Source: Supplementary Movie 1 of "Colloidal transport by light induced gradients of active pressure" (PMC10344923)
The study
The authors use E. coli (strain AB1157, unc cluster deleted) carrying the light-driven proton pump proteorhodopsin. In sealed chambers without oxygen, local green light intensity sets swimming speed. They ask what mechanical effect spatially patterned swimming speed has on passive objects.

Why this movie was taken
It is the basic experiment. Polystyrene beads (10 µm diameter) sit near the bottom of a 20 µm thick chamber in a dense bacterial suspension. A projected disc of light is kept centred on each bead (updated every 0.5 s): left half dim (slow swimming), right half bright (fast swimming), uniform background light outside. In the matching figure the disc radius is 40 µm. Dark-field microscopy, 4x objective: bacteria appear as white spots or haze, beads as saturated white circles; green marks are tracked bead paths. Left panel: whole field; right panel: enlargement of the dashed magenta box. No clock is printed; the matching figure's trajectories span 5 min. Scale bar probably 50 µm, as in that figure.

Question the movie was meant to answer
When swimming speed differs on the two sides of a bead, what happens to the surrounding bacteria and to the bead's position?

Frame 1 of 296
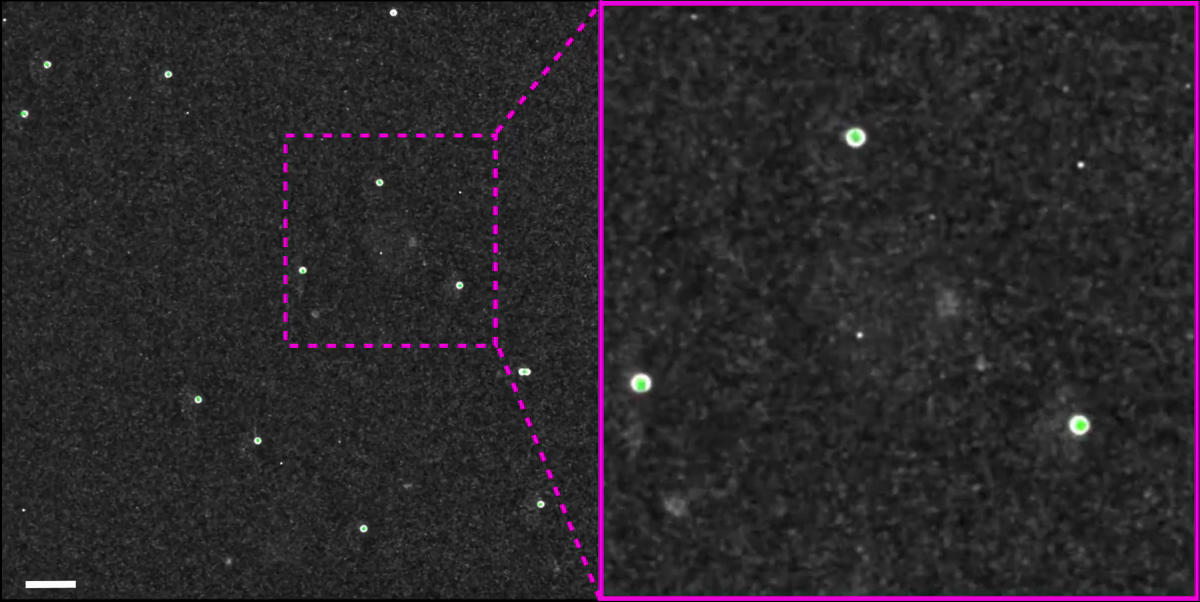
The E. coli here are swimmers whose motors run on light. Without oxygen, respiration cannot charge the membrane, so proteorhodopsin supplies the proton-motive force by pumping protons out under green light, and protons flowing back through the flagellar motors turn the flagella. Deleting the unc cluster removes the ATP synthase, which could otherwise sustain this force by hydrolysing ATP; in a similar unc-deleted strain, speed falls within about a second of light-off [PMC5823856], so swimming should follow local light closely. The beads are passive: they move only when cells collide with them or stir the fluid.

A disc that travels with each bead makes cells swim slowly on its left and fast on its right. In other work, swimmers accumulate where they slow down, because they take longer to leave [PMC6092124]. The two sides may therefore differ in both cell number and push per cell, and the test is whether these balance or drive the bead one way.

Gathering has probably just begun. The haze looks almost even, but it is already slightly denser on the left of all eleven tracked beads and not beside the untracked bead at the top edge. That consistency suggests the light acted shortly before this frame, since chance clumps would lie on either side. Each track is still a point, so no displacement has been recorded.

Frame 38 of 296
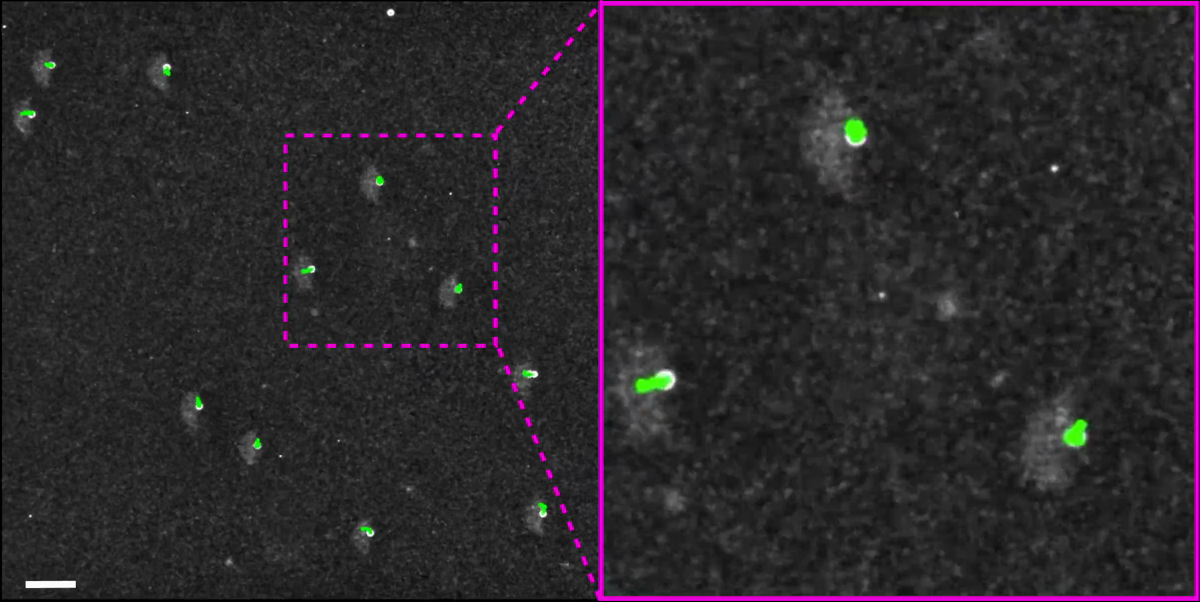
The cells have redistributed around the beads: E. coli now crowd the slow half beside every tracked bead, seen as a dense half-disc of scattered light on its left. The slight excess present at the start roughly triples by frame 13, reaching about three quarters of its present level, and grows only slowly after about frame 25. Cell number there thus approaches a plateau within tens of seconds, if the movie covers about 5 min. This fits cells lingering where the dim light weakens their proton-motive force, while the fast half is slightly thinner than the suspension farther away. The untracked bead at the top edge gains no such crowd, so the light pattern, rather than the bead itself, probably gathers them.

The beads respond more slowly and less uniformly. The left bead in the enlargement shifts just over one bead width away from its crowd (about 20 µm, if the crowd's edge marks the 40 µm disc; scattering makes the 10 µm bead look about 15 µm wide). Several others also move toward the fast side, including a joined pair tracked as one, but some mainly jitter or drift sideways. Perhaps the many slow cells outpush the fewer fast ones, but random collisions still compete with any net push.

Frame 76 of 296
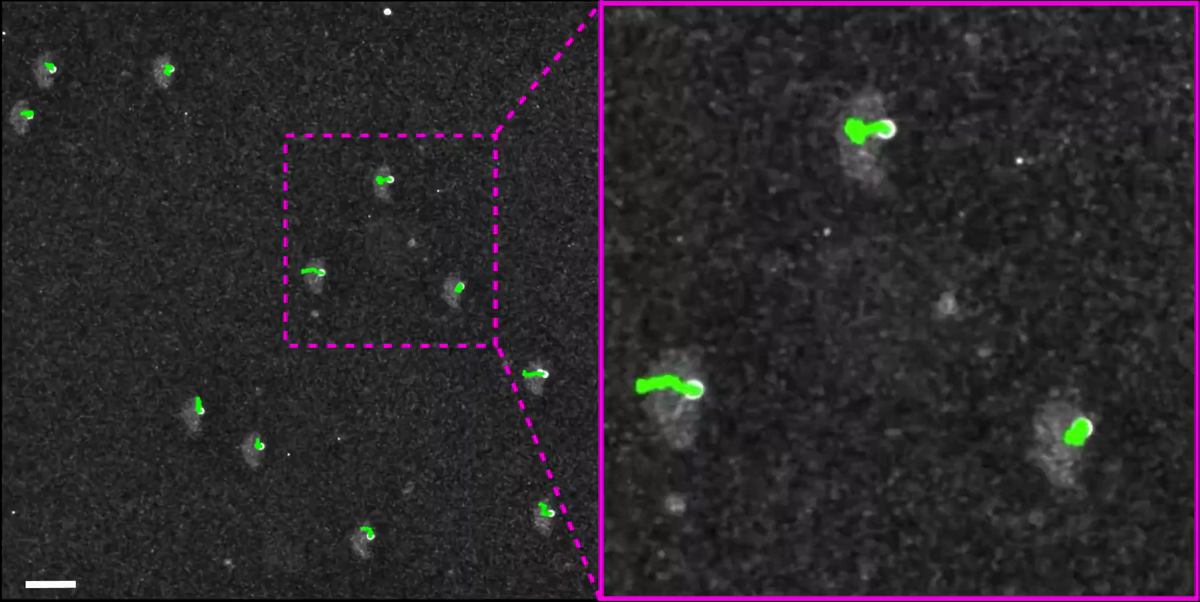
The slow-side crowd is not a fixed pile. It re-forms around each bead as the bead moves, so the asymmetry that could push it is continually renewed. In the enlargement, the crowds beside the left and upper beads advance with them and the haze thins behind. Cells left outside the dim half probably regain proton-motive force under background light and swim off, while newcomers slow and linger. The crowds also still thicken slightly.

The left bead keeps moving toward its fast side, reaching more than two and a half bead widths from its start, or about 40 µm on the disc's scale. The joined pair goes a little farther. The upper bead only jitters until about frame 57, then travels just over one width the same way, suggesting a weak bias that random collisions can mask. The lower-right bead barely advances, and elsewhere progress is still uneven.

A common current is unlikely: the untracked bead shifts slightly the opposite way, and a crowd-free speck on the fast side of the upper bead moves nearly two bead widths the opposite way, toward that bead. Whether direct pushing or fluid stirring dominates cannot be resolved here.

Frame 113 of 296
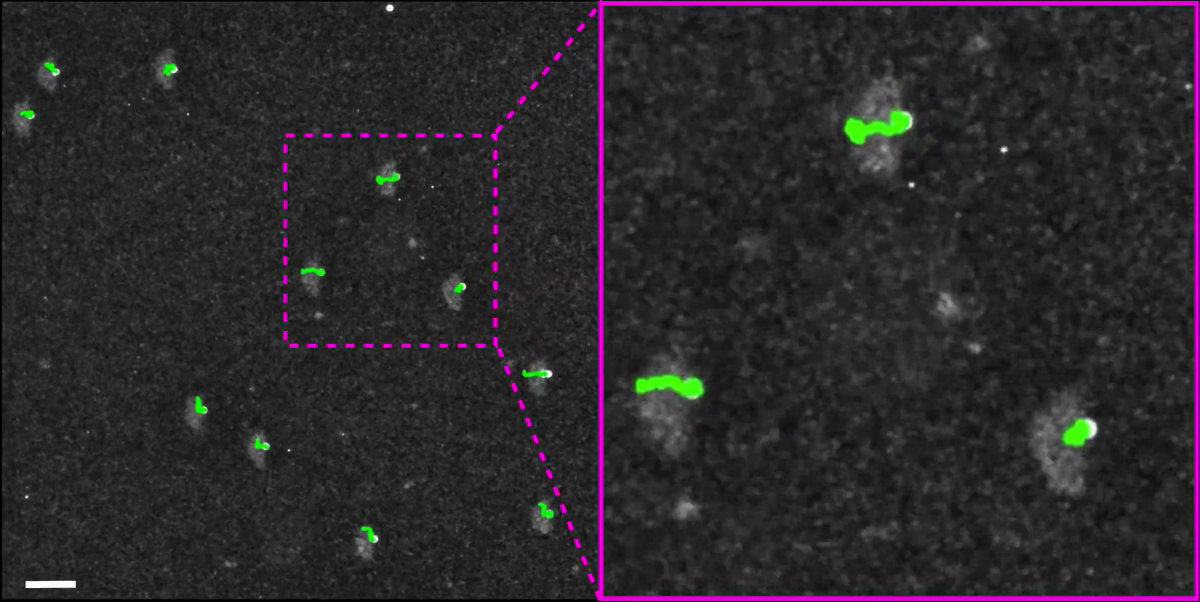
The slow-side crowds persist while the beads they flank advance unevenly, so a dense half does not guarantee a steady push. In the enlargement, the left bead creeps a little further toward its fast side, then stalls and backs up over its own path by less than a bead width, recovering part of this by the end, although bacteria stay packed in its dim half. The upper bead gains nearly one width with a brief setback, putting it about two and a half from its start; the lower-right bead barely moves. Most other tracked beads gain small distances toward the fast side. The bias is thus probably a small imbalance within strong random bacterial collisions.

The left crowd also shifts back with its bead, as expected if local light, not travel direction, sets where cells slow.

The untracked bead now edges slightly toward the fast side, weakening its earlier value as a drift control. Two small particles, however, wander in different directions, still arguing against one common current.

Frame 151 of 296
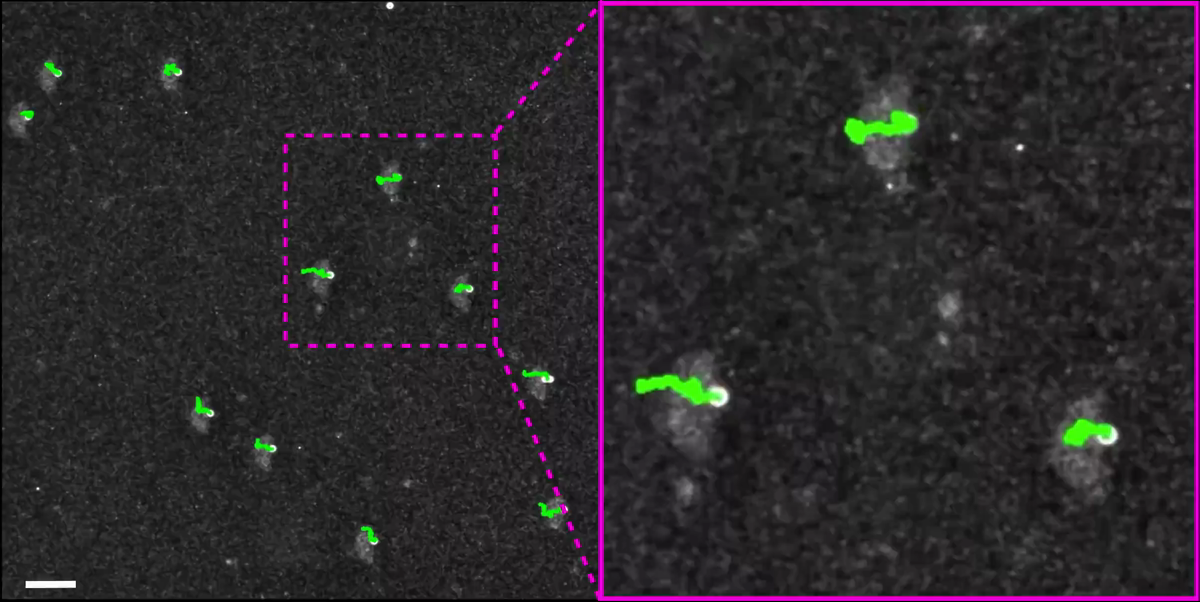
The bacterial bath keeps biasing beads toward their fast sides, but in bursts. In the enlargement, the left bead lingers near its stalling point and sidesteps by about frame 138. It then resumes, gaining about one bead width by frame 151 and ending about four from its start, or 60 µm on the disc's scale. The lower-right bead, long the laggard, now gains about one width, while the upper bead advances slightly, then stalls and backs up. The slow-side crowds persist throughout and follow the beads, so the stalls probably reflect chance collisions, not loss of the pattern.

If crowding exactly offset weaker thrust, the two sides would balance; continued progress suggests the crowded side slightly outpushes, though why is not visible.

The untracked bead and the clump between the tracked beads barely move along this axis. A speck beside the upper bead drifts toward the slow side while another drifts the opposite way. This again argues against a common current, though local stirring could still contribute.

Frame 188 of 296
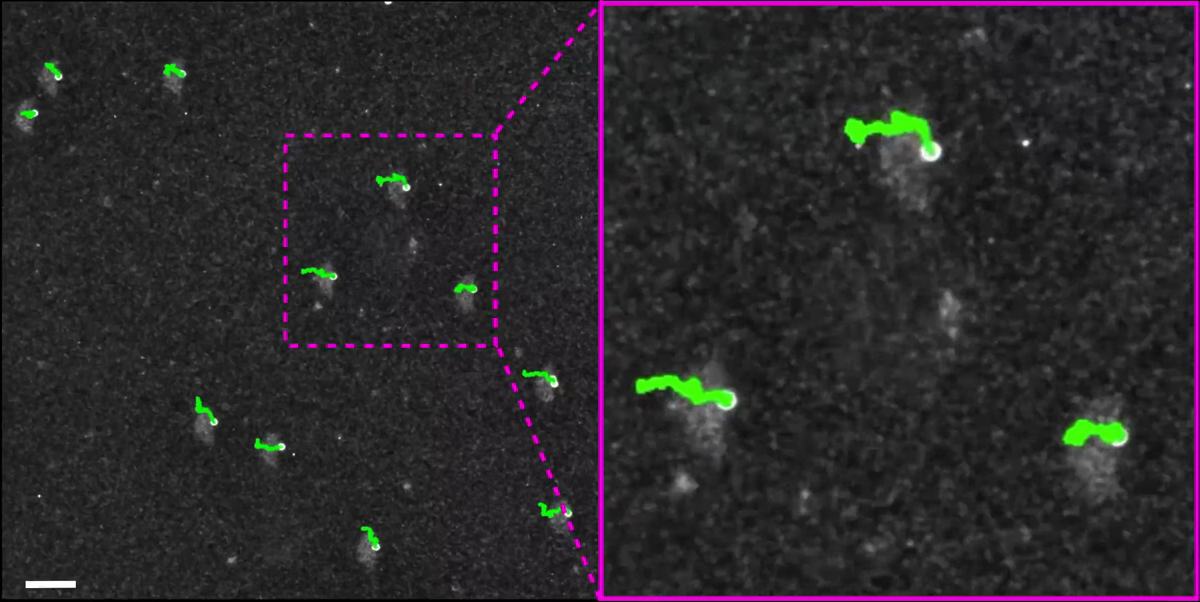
The bacterial bath still ratchets beads toward their fast sides, but its unpatterned kicks can briefly exceed the bias. In the enlargement, the upper bead resumes a slow advance, then within about the last ten frames is carried just over one bead width sideways, along the slow–fast boundary. The light is nearly uniform in that direction, so the jump is probably a chance burst of collisions or a local swirl. Its crowd shifts sideways too and thins at the former position, showing that cells gather and disperse quickly enough to keep up with the moving pattern.

The left and lower-right beads each creep forward by about half a width and then level off. Elsewhere, most tracked beads gain a little toward the fast side, two by about a width, and several also slip sideways. The untracked bead instead moves the opposite way sideways and starts leaving the field, while the clump stays put, so a shared current remains unlikely. A speck near the upper bead drifts toward the slow side, which could reflect local backflow or chance.

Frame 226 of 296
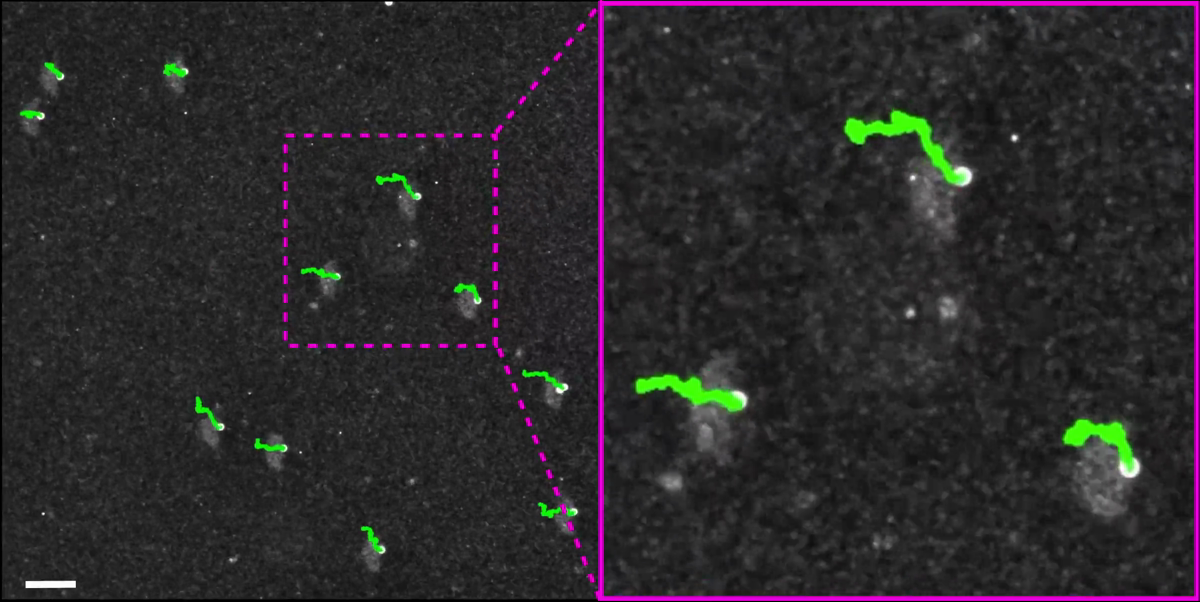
The bacterial bath keeps carrying beads toward their fast sides, but sideways transport is now as large as that push for some of them. The upper bead travels about one and a half bead widths forward and over one along the slow-fast boundary, its sideways motion ending by about frame 213 before it resumes moving forward. The lower-right bead slips about one and a half widths the same way, with about half a width of forward gain, and the left bead only creeps ahead. Most beads elsewhere gain a little toward the fast side.

My earlier reading of the upper bead's slip as a brief chance kick now looks too simple: it continued, and several tracks share its direction. The dense halves also sit off-centre that way, by roughly a fifth of the crowd's radius or less. However, this offset has been much the same since the crowds formed, beside slipping and non-slipping beads alike, so it may reflect a slight pattern offset and does not by itself explain when beads slip. The clump between the beads stays put, though it could be stuck to the glass.

The crowds still follow the turning beads, so cells continue to slow and gather wherever the dim half arrives.

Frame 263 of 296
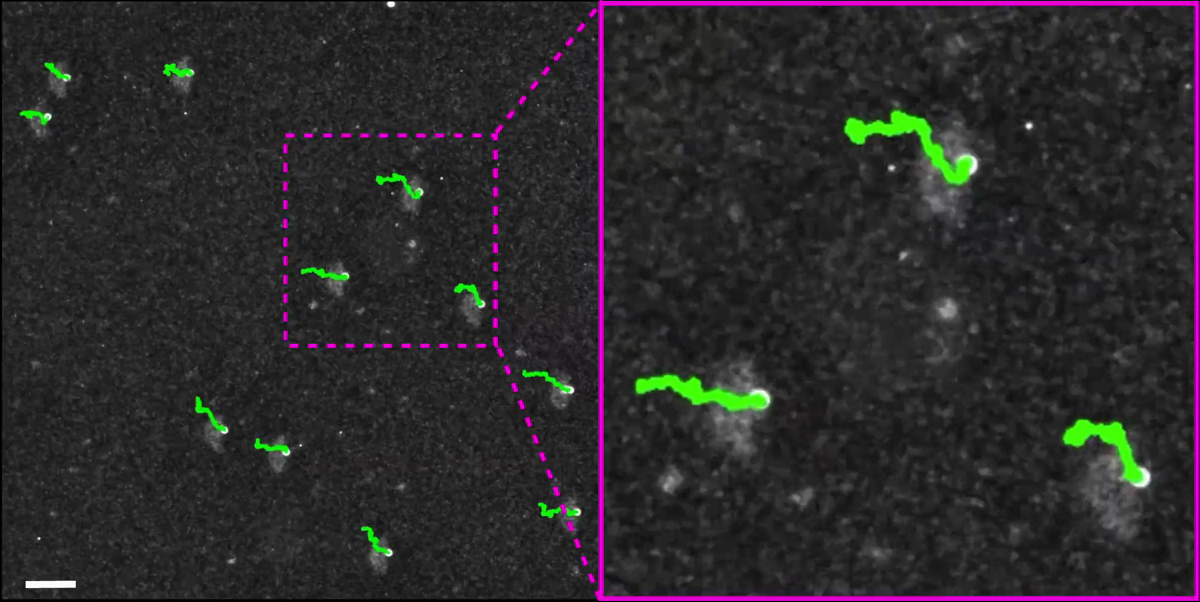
The bacterial bath now pushes the beads more cleanly along its own asymmetry. Every tracked bead gains toward its fast side, most by a third of a bead width to just over one and the joined pair by more than one and a half, while sideways slip becomes small. In the enlargement, the left bead advances by just over one width, mainly before frame 251, then levels off. It is now about six widths from its start, roughly 90 µm if the crowd's edge marks the 40 µm disc. The lower-right bead gains about half a width.

The upper bead inches forward and reverses its sideways slip by more than half a width. A speck near the clump drifts the same reversed way until about frame 257, while the lower-right bead still slips the old way. This weakens the idea of a steady shared drift and favours variable local stirring.

The crowds keep their small sideways offset whichever way a bead slips: the upper bead's crowd stays off-centre even as the bead reverses, which again suggests a fixed feature of the pattern. The untracked bead, without a crowd, hardly moves, which supports the light-made asymmetry as the source of the forward bias.

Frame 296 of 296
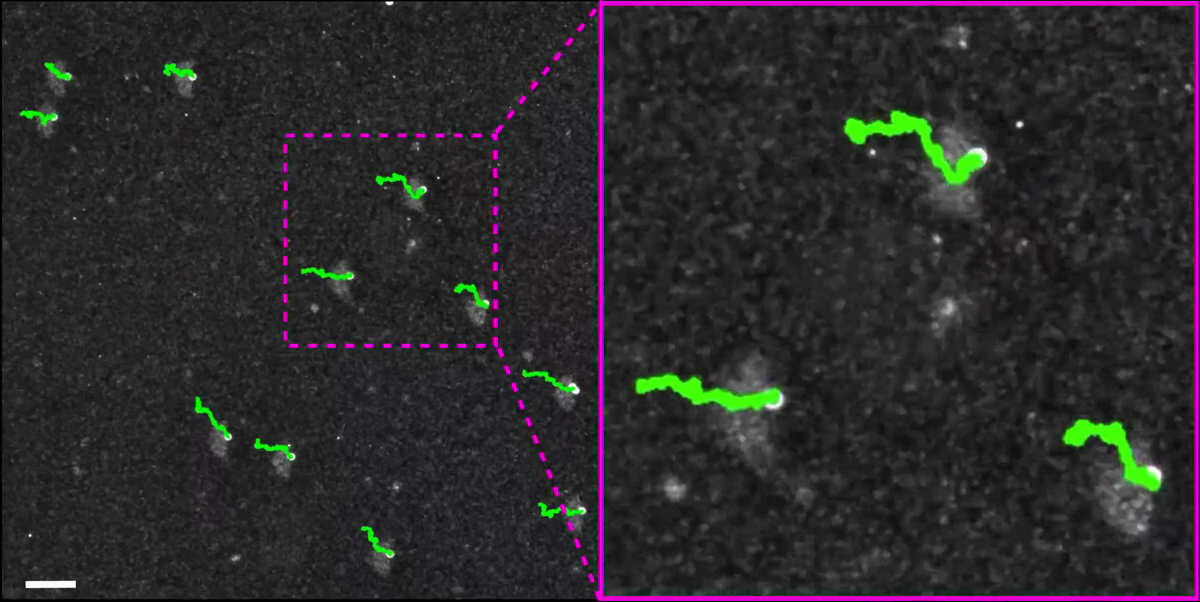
The bacterial bath still pushes its passengers away from the slow, crowded side, in steps. In the enlargement, the left bead gains just over half a bead width by frame 269 and then stalls; the lower-right bead gains about as much by frame 274; the upper bead creeps about half a width. Elsewhere gains range from almost none to about one width, while the crowds keep pace.

All eleven tracked beads end toward their fast side, by roughly two and a half to seven and a half visible widths (about 40–120 µm on the disc's scale), the joined pair farthest. Slower cells in greater number therefore probably outpush faster, sparser ones. Perhaps faster cells entering from outside squeeze the crowd and add cell-to-cell contact pressure against the bead; cell orientation and forces are not resolved here.

Some doubts remain. Sideways displacements mostly share one direction, so a weak drift or pattern offset again seems possible. A crowd-free speck near the clump also moves more than a bead width toward the fast side, but two near the upper bead end slightly the other way, as local stirring would produce.

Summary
Light sets the proton-motive force in these E. coli, and so their flagellar rotation and swimming speed; the beads move only when cells push them or stir the fluid. Times assume that the 296 frames span about 5 min. At frame 1 the suspension looks nearly even, but a slight excess already lies on the slow side of every tracked bead. Cells slowed by dim light then build this into a plain crowd: about half its final strength by frames 6–8 and three quarters by about frame 21–26, then a slow rise to a plateau near frame 110. It re-forms as its bead moves and leaves no lasting trail. The fast half is slightly depleted, clear only when many beads are averaged.

The beads respond more slowly, in bursts, stalls and reversals. In the enlargement, sideways slips are largest around frames 180–226 (about 3–4 min), after which forward motion dominates again. By frame 296 all eleven tracked objects (ten single beads and a joined pair) lie toward their fast side, by about 40–120 µm if the crowd's edge marks the 40 µm disc. On that scale the bar is about 100 µm; reading it as 50 µm would halve these distances, but would make the 10 µm beads look only 7 µm wide.

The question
Bacteria accumulate on the slow side, and the bead moves away from them, toward the fast side. The movie shows both effects clearly: crowding at frames 13–38, displacement at 76, 151, 226 and 296. It only partly establishes the cause. The untracked, crowd-free bead does not share the forward motion, but it is a single control, and no reversed or uniform pattern is shown. The companion simulations point the same way: a bead at the slow–fast boundary advances nearly three diameters, while beads fully inside the fast or slow half, described as having no net drift, shift by about one and less than half. Greater cell number on the slow side seems to outweigh weaker thrust per cell. However, forces and cell orientations are unresolved in the real suspension, and fluid stirring could contribute.

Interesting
1. All eleven tracked objects also end displaced sideways in the same direction, though two barely, while the untracked bead goes the other way. The crowds of the three enlarged beads sit off-centre in that direction, by about a fifth of their radius, from frame 13 on and whichever way the bead slips. A fixed pattern offset would explain the crowds; whether it also moves the beads is unclear. The circular swimming of E. coli near surfaces [PMC4438609] could contribute, though this is a guess. Mirroring the pattern left to right should reverse a pattern-linked slip, but neither a fixed drift nor a slip set by the cells' own handedness unless that slip depends on the pattern.

2. Crowds disperse as beads leave, so most cells probably slow without sticking (moderately sure). Single-cell tracking after switching to uniform light would measure recovery and reveal any adherent cells. The ATP-synthase deletion should help: in other work a deleted strain copied a light edge within about a minute and 10 µm, whereas an undeleted one took much longer and blurred it to 50 µm [PMC5823856].

3. Similar-looking crowds accompany unequal bead progress. Chance collisions, bead-glass friction or differences in cell alignment could cause this; I am unsure which. In the simulations, cells lining the slow region's edge share an orientation, perhaps pointing inward and compressing the crowd. Repeated runs on the same bead would separate chance from persistent friction, and fluorescent cells imaged at higher magnification would show alignment and contacts.

